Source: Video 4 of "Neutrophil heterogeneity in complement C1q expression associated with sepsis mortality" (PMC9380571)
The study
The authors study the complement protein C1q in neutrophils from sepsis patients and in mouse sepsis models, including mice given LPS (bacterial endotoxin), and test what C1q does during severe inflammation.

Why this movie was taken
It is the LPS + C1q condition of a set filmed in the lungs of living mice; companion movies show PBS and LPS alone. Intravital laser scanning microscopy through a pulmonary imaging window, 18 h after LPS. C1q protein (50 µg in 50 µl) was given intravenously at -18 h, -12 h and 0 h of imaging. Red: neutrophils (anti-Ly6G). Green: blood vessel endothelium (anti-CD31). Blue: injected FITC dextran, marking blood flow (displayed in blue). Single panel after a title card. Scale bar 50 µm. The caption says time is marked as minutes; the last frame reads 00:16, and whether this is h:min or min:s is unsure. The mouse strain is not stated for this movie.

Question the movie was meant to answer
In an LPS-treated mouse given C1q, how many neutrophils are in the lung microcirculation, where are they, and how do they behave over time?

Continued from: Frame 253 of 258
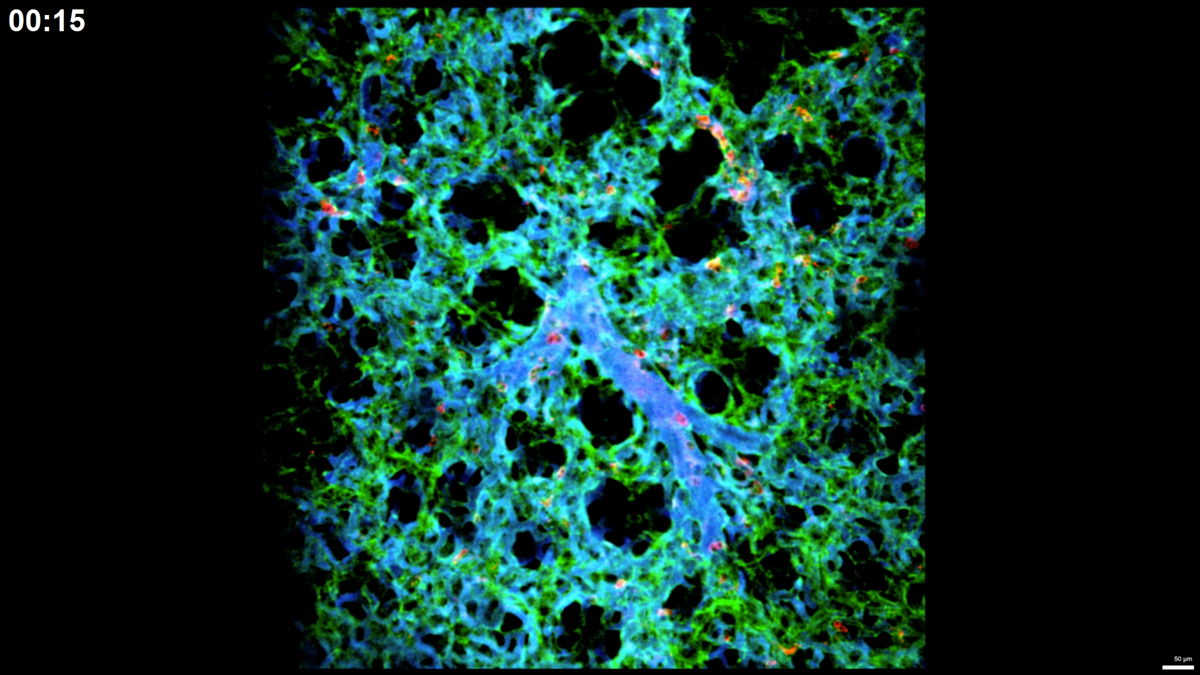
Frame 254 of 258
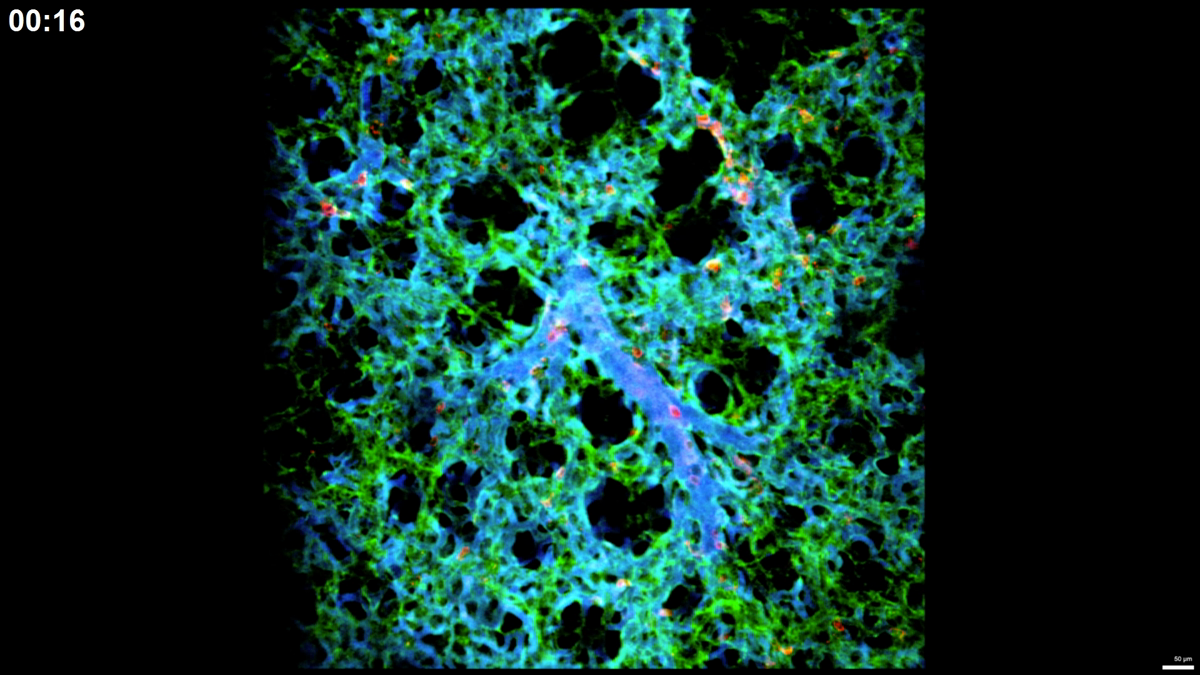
The side-branch neutrophil is still crawling at 00:16. Now in the right branch, just past where it divides, it sits nearly one cell diameter closer to the fork, and the alveolar outlines match 00:15 well, so this is unlikely to be a depth effect. Since 00:00 it has travelled about six cell diameters, roughly 120 µm by the scale bar, averaging about 7 µm per step. If the steps are minutes, as the caption says, that is close to the 6 to 11 µm per minute reported for neutrophils crawling in mouse lung microvessels (PMC11615809). Near the fork in the left branch, the compact signal has lengthened into what may be one stretched cell or two touching ones. At the lower right branch, the long-held cell is reduced to small fragments of signal and may be releasing or leaving focus.

The file beside the upper-right alveolus remains occupied at both ends, so it has not cleared and slow transit gains no support.

Overall, scattered neutrophils showed prolonged capillary retention and slow crawling toward the fork, without large aggregates. The companion LPS lung holds several times more Ly6G signal and forms dense clusters in its vessels, but one field per condition cannot show that C1q made the difference.

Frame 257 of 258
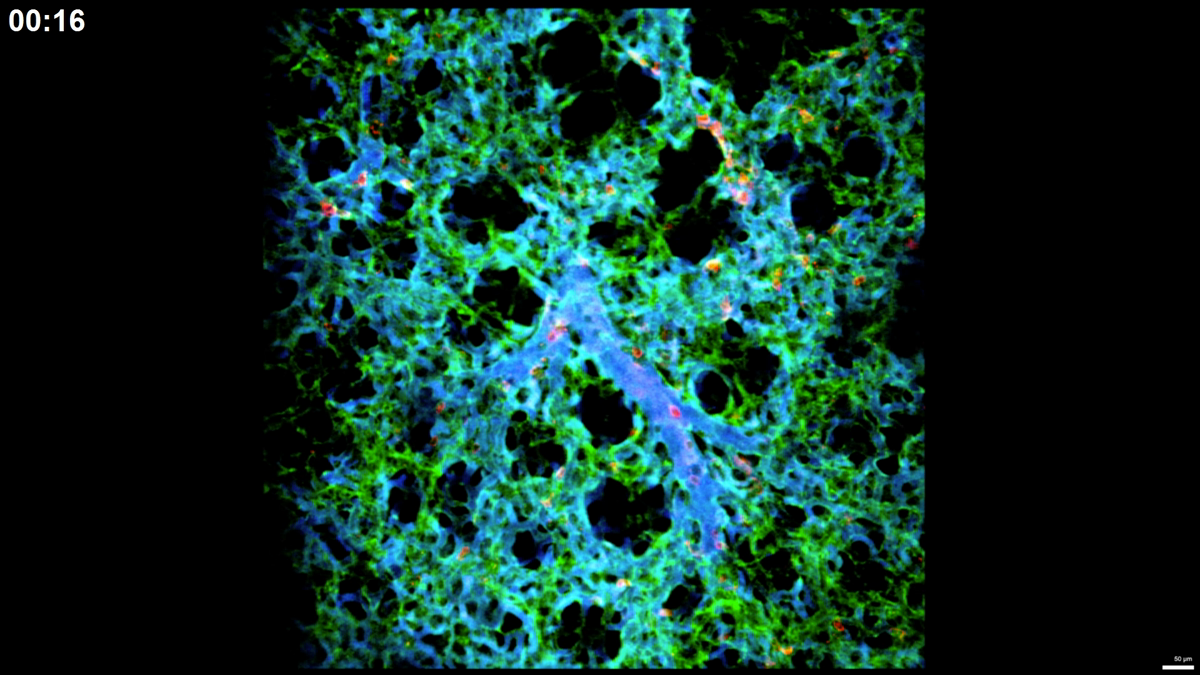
The lung shows no new behaviour: the clock still reads 00:16, and every Ly6G-positive neutrophil, dextran-filled vessel and alveolar outline is unchanged, so this last scan is simply being held. Whether the lower right-branch cell is releasing therefore stays open.

The held scan does show where the neutrophils are not. The alveolar airspaces contain almost no Ly6G signal; the cells lie in the larger vessel or in the capillary mesh around the alveoli. The profile that lay in a dextran-free gap beside the side branch from 00:03 to 00:12 is no longer seen there. This fits a response that is still mainly intravascular, as other work often finds after systemic LPS, rather than heavy migration into the airspaces. The evidence is limited: antibody given into the blood would label emigrated cells poorly, and deeper airspaces are not sampled. Nor can this pattern be credited to C1q, because a single field stands for each condition.

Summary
In the lung, alveolar capillaries narrower than a neutrophil make these cells deform and pause. In other work, LPS adds cell stiffening and adhesion, so more cells lodge. In this LPS + C1q lung, dextran-filled plasma spaces surrounded the airspaces throughout (00:00 to 00:16), and scattered Ly6G-positive neutrophils sat in the capillary mesh and in a branching vessel about 50 µm wide. Many capillary cells hardly moved for several scans. In the wide vessel, where fit cannot hold them, cells crawled in small steps while its walls stayed fixed. All seven cells that could be followed, in the side branch and in the right and left branches, moved toward the fork. One went from the side branch through its mouth into the right branch, about six cell diameters (roughly 120 µm by the scale bar) over 16 steps. A group also entered a small upper-left vessel from the mesh and moved along it. Such crawling fits wall adhesion through integrins, though no integrin was imaged. Neutrophils beside the upper-right alveolus persisted and became denser. The airspaces held almost no Ly6G signal. Some apparent gains and losses at 00:02, 00:07, 00:12 to 00:13 and 00:15 were probably depth or breathing effects.

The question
Partly answered. Roughly 50 to 140 Ly6G-positive profiles were visible per scan, depending on the cut-off, in a field about 1 mm wide by the scale bar. Neutrophils measure nearly 20 µm across by that bar, about twice the usual size, so it may overstate distances. Most were single cells or small groups in alveolar capillaries, with fewer in the larger vessel, and none formed a large aggregate. Frames 120 and 141 show retention, frames 141 to 166 and 209 to 254 the crawling, and frames 235 and 257 the persistent file. If steps are minutes, as the caption says, crawling averaged about 7 µm per minute, close to published lung values (PMC11615809).

In the companion movies, the LPS-alone field held about two to seven times more Ly6G-positive area and formed dense clusters in vessels. The PBS field held few neutrophils at first and more by its end, approaching this movie's level. Ly6G area here fell by about a third during the recording, but the haze in the lumen also dimmed, so fading label may explain part of it. The difference is in the direction expected if C1q lowers neutrophil retention, but one field per condition, with unknown display settings, cannot establish it.

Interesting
First, crawling in the larger vessel shared one direction, toward the fork, and the mid-branch pair was lost at 00:07. The right branch may thin out simply because cells crawl out of it faster than others enter. I am confident of the crawling, but not of its cause: flow direction, chemokine on the endothelium or the 0 h C1q dose could each matter. In other work neutrophils usually crawl across or against the flow (PMC4192594). Tracked beads or red cells would give the flow direction, and Mac-1 blockade would test the adhesion.

Second, the neutrophil file beside the upper-right alveolus already spanned about 110 µm at 00:00 with gaps. By 00:16 it spanned about 135 µm and its Ly6G area had doubled. Early lodged cells may slow or recruit others. My confidence that it filled in is fairly high, but not why. Faster z-stacks with tracked red cells, with and without integrin blockade, could separate jamming from adhesion.

Third, one Ly6G-positive profile sat from 00:03 to 00:12 in a gap between tributaries of the side branch that held neither dextran nor CD31 signal. It could be a neutrophil that had left the vessels, or a cell above or below the imaged level. My confidence is low. Z-stacks and a genetic neutrophil reporter would decide. By contrast, the CD31-rich, low-dextran patches are about as common in the PBS lung, so they are not good evidence of obstruction by LPS.

